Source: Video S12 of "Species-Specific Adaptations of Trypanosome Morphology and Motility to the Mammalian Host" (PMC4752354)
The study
The authors use high-speed microscopy to compare the shape and swimming of four livestock-infecting African trypanosomes (Trypanosoma vivax, T. brucei, T. evansi and T. congolense) taken from the blood of infected animals. In these single-celled parasites the flagellum is attached along the cell body and points towards the anterior end.

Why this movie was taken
It is one of a set used to analyse single flagellar beats of individual parasites. It shows T. evansi strain KETRI 2479 (originally from a camel in Kenya) in a fresh, undiluted wet film of mouse blood, among red blood cells. No fluorescent marker is described; this is a greyscale light-microscope view in a single panel. White lines are drawn on by the authors: each marks where the posterior end of the analysed cell was at the start of a flagellar beat. Recorded at 500 frames per second (2 ms per recorded frame); playback speed is not stated and no clock is printed. Scale bar 10 µm.

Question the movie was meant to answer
How does a single T. evansi cell move through blood, and how do its speed, direction and shape relate to its flagellar beating and its surroundings?

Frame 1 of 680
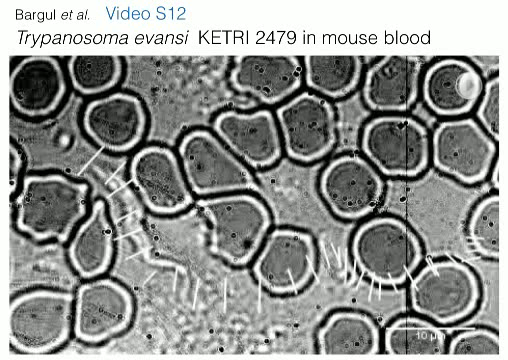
A single *Trypanosoma evansi* cell lies in a plasma channel between crowded mouse red cells. It is seen by refraction alone, as a slender, wavy body running diagonally past a teardrop-shaped red cell, with a thin end reaching into the open plasma beyond. That thin end is probably the anterior, where the flagellum tapers off the body. In African trypanosomes, the flagellum is attached along the cell, so dynein-driven bending of its axoneme deforms the whole body, constrained by a subpellicular microtubule corset. Waves travelling from the anterior tip towards the posterior pull the cell forward, flagellum first; base-to-tip waves can reverse or reorient it. At this scale viscosity dominates and gliding is negligible, so progress depends on each beat and on what the cell can push against.

The red cells are both obstacles and possible footholds. They are deformable, and several are already polygonal or indented where they crowd together, though one frame cannot show whether the parasite shaped any of them.

The authors' beat marks already lay out the whole route. The parasite lies alongside the widely spaced marks at one end, so it is probably at the start. Marks crowd together farther along, predicting less progress per beat there, which the movie can now test.

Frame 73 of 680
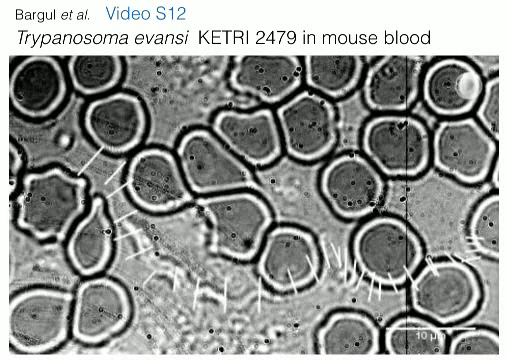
The trypanosome is swimming forward, thin flagellar end first, out of the gap between the teardrop and oval red cells into the open plasma. This supports the earlier guess about which end is anterior. Its posterior has passed three beat marks, advancing roughly 8–9 µm in about 0.13 s (near 65–70 µm/s at 2 ms per frame), so each beat gives a sizeable step along a gently curving path. Wave direction can be followed here: a fresh bend forms at the thin front, and existing bends shift back along the body while the cell moves forward. The flagellum is therefore beating tip-to-base, the pulling mode described for *T. brucei* (PMC3499580). The front bends sharply and the thicker, microtubule-stiffened rear follows more smoothly, as expected if the body damps the wave.

The oval red cell was elongated beside the parasite. As the body leaves, it rounds up and bulges into the vacated gap, still drawn out where it touches its neighbours. It was probably squeezed by the passing body and is recoiling through its elastic spectrin skeleton. Such contact could give the beating body a wall to push against, but rapid progress alongside red cells does not prove it.

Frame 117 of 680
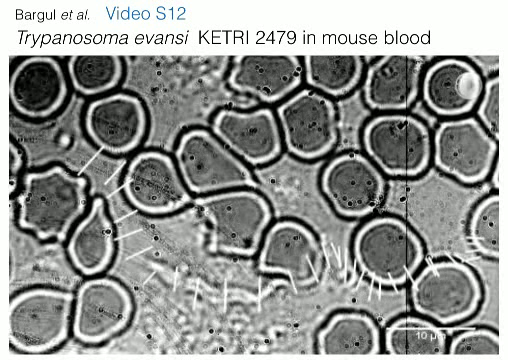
The trypanosome keeps swimming anterior first, and its flagellar end is now working against the next red cell along its route. Soon after the tip arrives, that cell's rounded edge dents. The dent then moves, deepens into a broad notch and reshapes, leaving a flattened side and a drawn-out corner. These shifting deformations, with partial recovery between them, fit repeated pushes from a bending anterior against an elastic membrane skeleton. A small dark loop briefly appears within the red cell's outline, so the tip may also slip over or under it.

Meanwhile the posterior passes two more beat marks, about 6 µm in 0.09 s, so its speed stays near 70 µm/s and this first contact has not slowed the parasite. Its body now curves through open plasma, and its rear is turning onto the course already taken by the front. The contact could offer something to push against, or be an obstacle that steers the tip. The closely spaced marks just beyond this cell suggest that progress per beat will fall there.

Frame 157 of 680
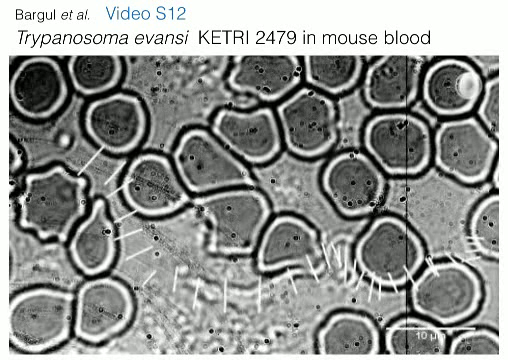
The trypanosome is threading its flagellar end past the notched red cell and into the narrow gap before the next, rounder one. The thin front appears there as a fine arch that reaches across the gap, and the round cell's near side becomes slightly angular where the arch meets it, probably from first contact.

The notched cell is being worked by the body behind the tip. Its lower edge bulges outward, then turns concave, while its far corner is drawn to a point. This in-and-out sequence fits bends of the undulating body pressing on an elastic membrane, rather than one steady push. A dark band stays across that corner, strengthening the idea that the parasite partly overlaps the red cell, above or below it.

The rear body is still in open plasma and keeps its pace: the posterior passes two more marks and covers about 5–6 µm in 0.08 s, close to 70 µm/s. The anterior has therefore entered the crowded zone without yet costing the cell any speed.

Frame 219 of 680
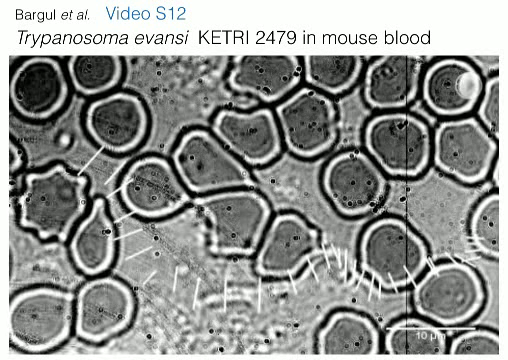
The trypanosome stops, backs up slightly and redirects its anterior in the narrow gap between the notched and round red cells, rather than passing straight through. Its flagellar end first folds into a tight loop there, and as it does so the rear, still in open plasma, slows from about 70 µm/s almost to a halt. The round cell's near side is then pushed in and recovers its curve within a few views, showing an elastic membrane. Meanwhile the whole rear body holds still and then slips backward by roughly 0.6 µm, and the looped front draws down out of the upper gap. Net advance over this interval is under 1 µm in about 0.1 s.

A blocked tip recoiling from the red cell could explain this. A brief switch to base-to-tip beating is another explanation: in *T. brucei* such reversal is favoured by tight obstacles, moves the cell backward and folds the flagellum into a hook (PMC3499580). The wave itself cannot be followed here, so reversal is only probable.

The notched cell's pointed lower corner is gone and its underside stays hollowed beneath an arched body bend, in place of the earlier in-and-out pushes. This arch matches the curve of the closely spaced beat marks.

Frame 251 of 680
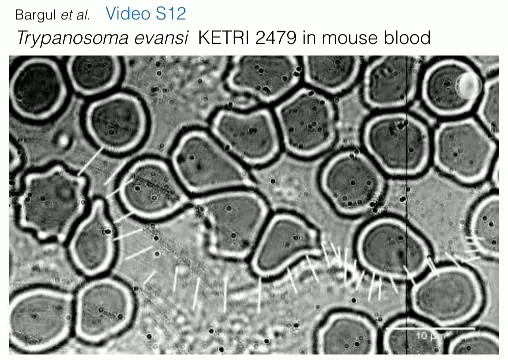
The trypanosome has found a way on: its anterior now runs beneath or over the lower margin of the round red cell instead of turning up through the gap beside it. A small dark mark appears inside that margin, spreads into a band along it, then shifts toward the far side. This is probably the thin flagellar tip bending and advancing while overlapping the red cell. The round cell flattens and then draws out toward its next neighbour, as an elastic cell pushed from below would.

Forward swimming restarts as soon as the front takes this route. The posterior, motionless a moment earlier in the open plasma, moves off again and gains about 3–4 µm by the end, reaching the next beat mark only after a pause of about 0.15 s, several times the usual interval. The halt therefore came from the front's encounter with the red cells, although the rear itself had free space around it.

Behind the tip, the body becomes visible as a smooth arch under the notched red cell, whose underside stays hollow while its corner stretches along the arch. The arch holds its place along the beat marks, so the body seems to be following a path bent around its neighbours. Whether the red cells guide it or merely yield remains open.

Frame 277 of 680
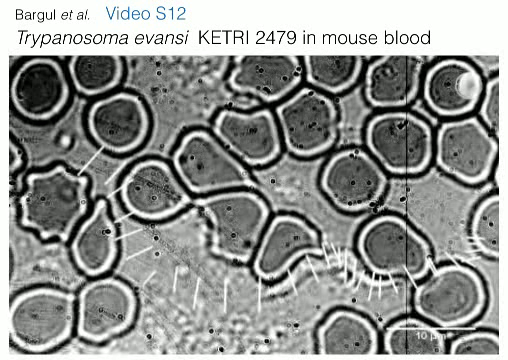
The trypanosome is lowering its anterior off the round red cell and sliding it along that cell's lower edge, towards the junction with the next oval cell. The dark band inside the round cell's margin first swings to its far side, then fades as the parasite's outline emerges just below the edge. The thin front has probably moved from overlapping the red cell to lying beside it. By the end, the oval cell's facing edge is flattened, with a new curved line just inside it. The tip has therefore probably reached this neighbour and is pressing on or overlapping it.

Behind the tip, the body holds an S-shaped course: arched under the notched cell, whose hollow deepens, then dipping beneath the round one. This course matches the crowded beat marks, strengthening the idea that the rear follows a path set by the front. The posterior is now moving faster than at the start, covering roughly 4 µm in 0.05 s (about 80 µm/s) and leaving the open plasma for the flank of the notched cell. Contact between a long stretch of the body and yielding red cells is therefore not slowing the parasite, and may give it purchase.

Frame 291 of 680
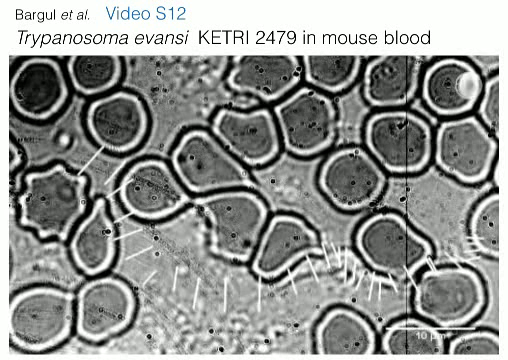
The trypanosome is working its anterior into the junction between the round and oval red cells, apparently wedging them apart. The round cell's lower flank, still rounded at first, is progressively pushed in until it runs almost straight up to a blunt point beside the junction. A channel opens below that flank, and a dark thickening, probably the flagellar tip or the front just behind it, appears at the oval cell's near corner. The oval cell's upper edge flattens, while the curved line inside its near margin is lost, so the tip has probably slipped off this cell and into the gap.

Both cells yield in a smooth sequence without springing back, which fits one sustained bend pressing on their elastic membranes, though the tip itself is not resolved. The beat marks run through this same junction, so the posterior should later pass here too. Behind the tip, the body keeps its curved course beneath the notched and round cells. Its posterior is still moving fast along the notched cell, gaining about 2–3 µm in under 0.03 s. The marks it passes here lie about 4 µm apart, the longest steps of the route, so wedging red cells apart with the front does not by itself shorten the beat's yield.

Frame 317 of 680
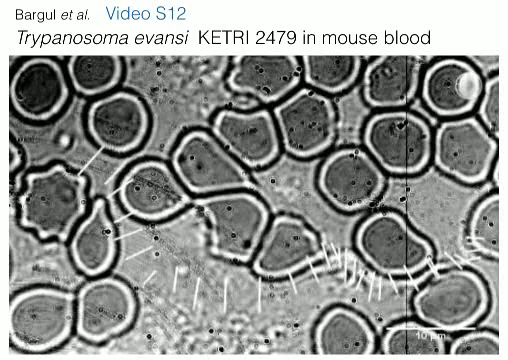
The trypanosome has pushed its front through the junction, bending the oval red cell as it goes. A dent opens in the oval cell's upper edge, deepens into a notch, then moves back to the side facing the oncoming body, and flattens out. The dent runs opposite to the swimming direction, as expected if a tip-to-base bend, like those seen in open plasma at the start, is passing down the body while the cell advances. Turning of the oval cell could contribute.

The round cell's lower corner is squared off, drawn to a point and then rounded again. Both neighbours end smooth, with an open slanting channel between them, so the sustained yielding seen earlier was largely elastic. The oval cell stays tilted, probably held aside by the body. Faint outlines beyond the junction suggest that the tip has reached the plasma there.

Behind, the notched cell's hollow underside straightens as the arched bend relaxes or moves on. The posterior follows along that cell's flank, gaining nearly 3 µm in 0.05 s, so progress is easing from its peak to roughly 50 µm/s as more of the body enters the narrow passage.

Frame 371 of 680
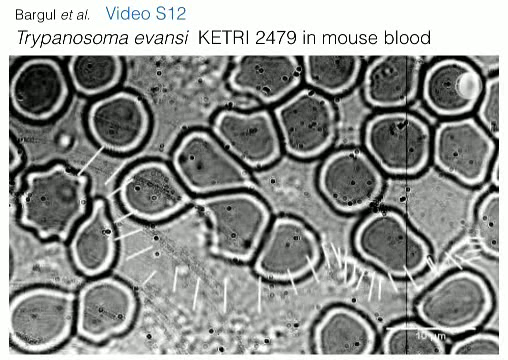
The trypanosome's front is now clear of the junction and beating in the plasma beyond, confirming that the tip had got through. It first appears there as a small loop against the next red cell, then briefly straightens into a thin line up that cell's side, before curving again along the last beat marks. That neighbour's facing edge is dented and then sits farther back, probably pushed by the tip. The curved form recurs about every 20 frames (40 ms), so the flagellum is beating about 25 times a second against a yielding obstacle, and its bends pass from the tip back along the body.

Behind the tip, the oval cell is notched again at its near corner, then becomes smooth but tapered, so another body bend probably passed through the channel.

The notched red cell loses its drawn-out corner and hollow underside and rounds up, showing elastic recovery as the body leaves it. The posterior has entered the crowded beat marks beside it and covers about 5 µm in 0.11 s. Its steps now shrink from more than 2 µm to about 1.3 µm per beat. The beat rate matches that at the start, when each beat gained nearly 3 µm, so the cell is losing distance per beat rather than beats.

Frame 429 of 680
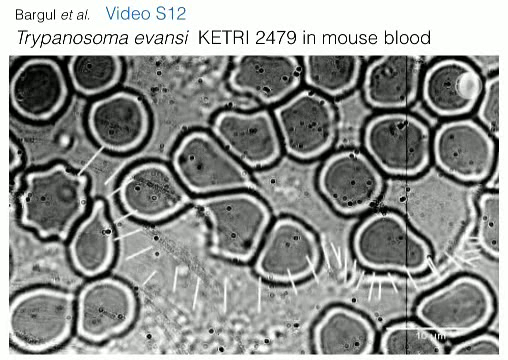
The trypanosome is still beating, but its front is going almost nowhere: the anterior swings back and forth against the same red cell beyond the junction. It alternates between a bent form, beside which that neighbour's near edge looks notched, and a nearly straight line along the cell's side, reaching up to its contact with the next red cell. The straight form returns about every 20 frames, so roughly three beats pass here at about 25 per second, unchanged from before. The tip may be probing that upper gap, but no passage through it is visible.

Behind it, the body settles along the underside of the round red cell, which changes from a sloping, uneven edge to an almost flat one ending in a drawn-out corner. The oval cell becomes more tapered and slightly waisted on the other side of the channel. The posterior creeps along the crowded marks under the round cell, about 3 µm in 0.12 s, or roughly 1 µm per beat. That is about 27 µm/s, well under half the speed in open plasma. Vigorous beating with little net advance confirms the predicted short steps, with obstruction of the front the likely cause.

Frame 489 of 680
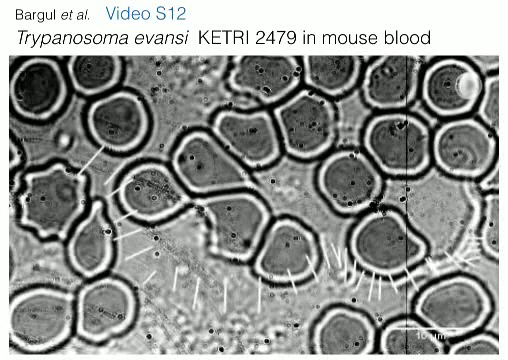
The trypanosome is now making headway at the upper contact it had been probing, working its flagellar tip into, and probably over or under, the next red cell. That cell's lower margin is drawn to a point and rounds up again about every 20 frames, so each beat, at about 25 per second, tugs or presses once on its elastic membrane. Curved lines then appear inside its outline and change shape, probably the bending tip overlapping it. By the end, its junction with the neighbour beside the parasite looks more open. Repeated bending may therefore find a route past an obstacle that first stalled the cell.

Behind the front, the round red cell's flattened underside regains its curve and the oval cell loses its taper and waist. Both are recovering as the body advances or its bends relax. The posterior is visible leaving the underside of the round cell along the beat marks, about 4–5 µm in 0.12 s. Its speed has risen to nearly 40 µm/s and its steps to about 1.5–2 µm per beat, as expected if the front has begun to gain room.

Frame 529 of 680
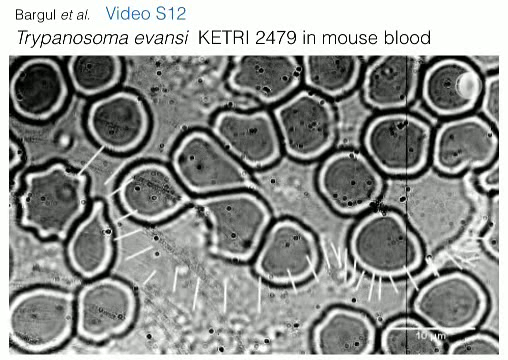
The trypanosome is keeping its flagellar end engaged with the upper red cell, bending hard there without clearing it. Lines within that cell's outline change from a curve to a band near the lower margin, then to a tight coil a few micrometres across, which shifts and fades. This is probably the thin anterior folding as it overlaps the red cell; African trypanosomes live outside red cells, so entry is unlikely. The lower margin is first drawn to a point, then flattens, and finally caves into a deep notch where the body meets it. The changing deformation suggests beats pushing in different directions, so the headway inferred earlier is at best partial.

Just behind, the body kinks towards the coil and then realigns with the notch. The round cell's drawn-out corner retracts, an elastic recovery as body pressure in the channel eases. The rear is not held up with the front: the posterior draws out through the round-oval junction, gaining nearly 4 µm in 0.08 s. The body is therefore catching up with a confined front, and the coil and kink probably take up part of that length.

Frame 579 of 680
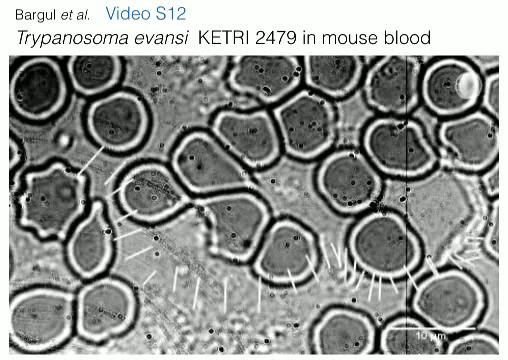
The trypanosome has found a new way forward: its front leaves the notch in the upper red cell and parts that cell from its neighbour across the plasma pocket. The notch shrinks and the lower margin flattens as the body swings towards their shared junction. The separation does not start there, however. The neighbour dents first at its far upper corner, beside a third red cell, while the junction facing the pocket is still closed. The hollow recovers, returns more deeply and spreads down towards the pocket until the whole facing side caves in and the upper cell's near corner is pinched. The thin front has therefore probably passed over or under the corner of the upper cell and emerged on its far side, so its bends prise the two cells apart from there. A slender, wavy structure, probably the flagellar front, shows in the gap, and the third cell becomes wavy along its lower edge.

The neighbour bulges back almost at once, though the upper cell stays indented, as expected from a passing bend on an elastic cell.

Behind, the body straightens along the edge of the pocket and then kinks outward. The posterior gains only about 1.6 µm in 0.1 s, one of its slowest stretches, although bending continues. Repeated beating thus seems to reorient the front until a gap yields.

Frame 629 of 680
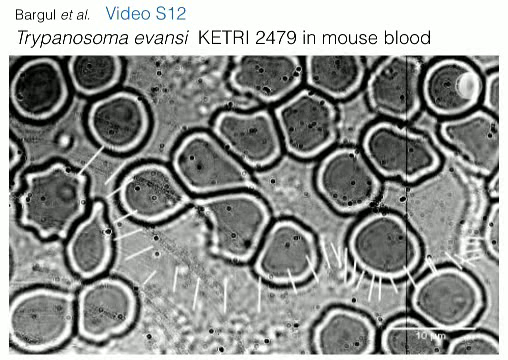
The trypanosome is feeding its body into the gap it opened, and the channel now looks more like a passage than a brief wedge. The neighbour is first notched at its far corner; the hollow spreads down its facing side towards the oncoming body, then flattens. This again fits a tip-to-base bend, although here the direction is inferred from the red cell. The upper cell's indented corner smooths into a slanting side, leaving a nearly straight channel in line with the parasite. The third cell's lower edge also changes shape, supporting arrival of the tip there.

The rear follows slowly: the posterior moves from just beyond the round-oval junction to the last group of marks, about 2.5 µm along its path in 0.1 s, partly by swinging sideways across the pocket. That is near 25 µm/s, or about 1 µm per beat, against nearly 3 µm in open plasma. Opening the gap has therefore let the front through, but has not yet restored long steps while much of the body is still bent through it.

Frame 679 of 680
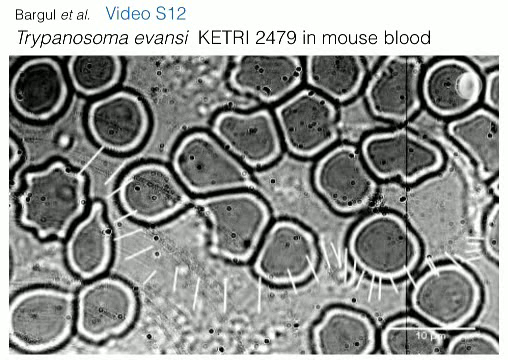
The trypanosome is driving its front deeper, between the red cell flanking the channel and the third cell above it. The flanking cell's upper edge is peaked, then rounded or hollowed, then peaked again at intervals of about 18–20 frames, so each beat, still near 25 per second, presses on this elastic cell once. A plasma gap opens above the cell, and fine lines appear at its far end, so the tip has probably reached the next pocket. The upper cell's corner yields more steadily, leaving a wider channel that the thicker body now occupies as a wavy band.

The rear is drawn in steadily behind it. The posterior climbs through the last group of marks, about 3 µm in 0.1 s, and ends at the final one, with steps of only about 0.6–1.3 µm per beat. Nearly the same beat rate gave steps of almost 3 µm in open plasma and about 4 µm while the front first slid between red cells. Red cells probably both obstruct the parasite and steer it, while continued bending lets it find gaps.

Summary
Dynein-driven flagellar bending deforms the whole trypanosome, which advances flagellar end first by pushing through plasma and against elastic red cells. Bends run tip-to-base, directly visible in open plasma at the start. Times assume one movie frame per recorded frame (2 ms).

- 0–0.33 s: the parasite leaves a gap between red cells, crosses open plasma at about 70 µm/s and dents the first red cell without slowing.
- 0.33–0.45 s: its front folds in a narrow gap; the cell stops, slips back about 0.6 µm and redirects.
- 0.45–0.63 s: the front passes beneath the round red cell and wedges through the next junction, while the rear moves at 50–90 µm/s.
- 0.74–1.06 s: the front bends repeatedly against cells around a plasma pocket, probably overlapping one; the rear advances at about 25–45 µm/s.
- 1.06–1.36 s: the front opens another gap and feeds through; the rear follows at about 15–30 µm/s to the last mark.

Most red cells deformed earlier regain smoother outlines, so their yielding is largely elastic. Probably the flexible front finds a route and the stiffer rear follows it.

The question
The movie answers this well for one cell. The posterior can be followed past the authors' marks to the end, covering about 59 µm in 1.33 s (mean near 44 µm/s). Where the front's bending can be timed (frames 340–520), it repeats about every 40 ms, and the marks give a similar rate at the start: about 25 beats per second, somewhat above the 18 Hz reported for forward-swimming *T. brucei* (PMC3499580). Speed therefore varies mainly with distance per beat: nearly 3 µm in open plasma, about 4 µm while the front slides between the first red cells, about 1–2.5 µm along the crowded middle, and 0.6–1.3 µm at the end. Crowding does not always slow the cell: its longest steps come with the front among red cells. In pillar arrays, obstacles of red-cell size and spacing likewise give *T. brucei* its highest speed (PMC3499580). Direction changes where the front meets neighbours, and body shape follows the available gaps (frames 219, 317 and 679). One cell cannot separate obstruction from changes in beat form.

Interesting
1. The cell stops and backs up in open plasma because of what its front meets. Around frames 165–225 the rear halts and slips back while the flagellum is hooked between two red cells. No mark is set for about 0.15 s. This could be elastic recoil or a brief base-to-tip reversal, which in *T. brucei* is favoured by tight obstacles (PMC3499580). Confidence in the backward slip is high, in reversal low to moderate. Tracking a labelled flagellum at full frame rate would test it.

2. The anterior probably overlaps red cells. Curves and a coil appear inside one cell's outline (frames 489–529), and the next gap then opens first on that cell's far side. The parasite may escape crowding by moving above or below cells, perhaps limited here by the thin film. Confidence is moderate; entry into the red cell is unlikely. Fast three-dimensional imaging with membrane labels, in films of different depth, would test it.

3. One red cell stays drawn out after the parasite leaves. The oval cell beside the starting position rounds up but keeps a point at its neighbours from frame 219 to the end. This could reflect adhesion between red cells or slow membrane recovery. Confidence in the shape is high, in the cause low. Parasite-free films, or pulling comparable cells with optical tweezers, could distinguish these.

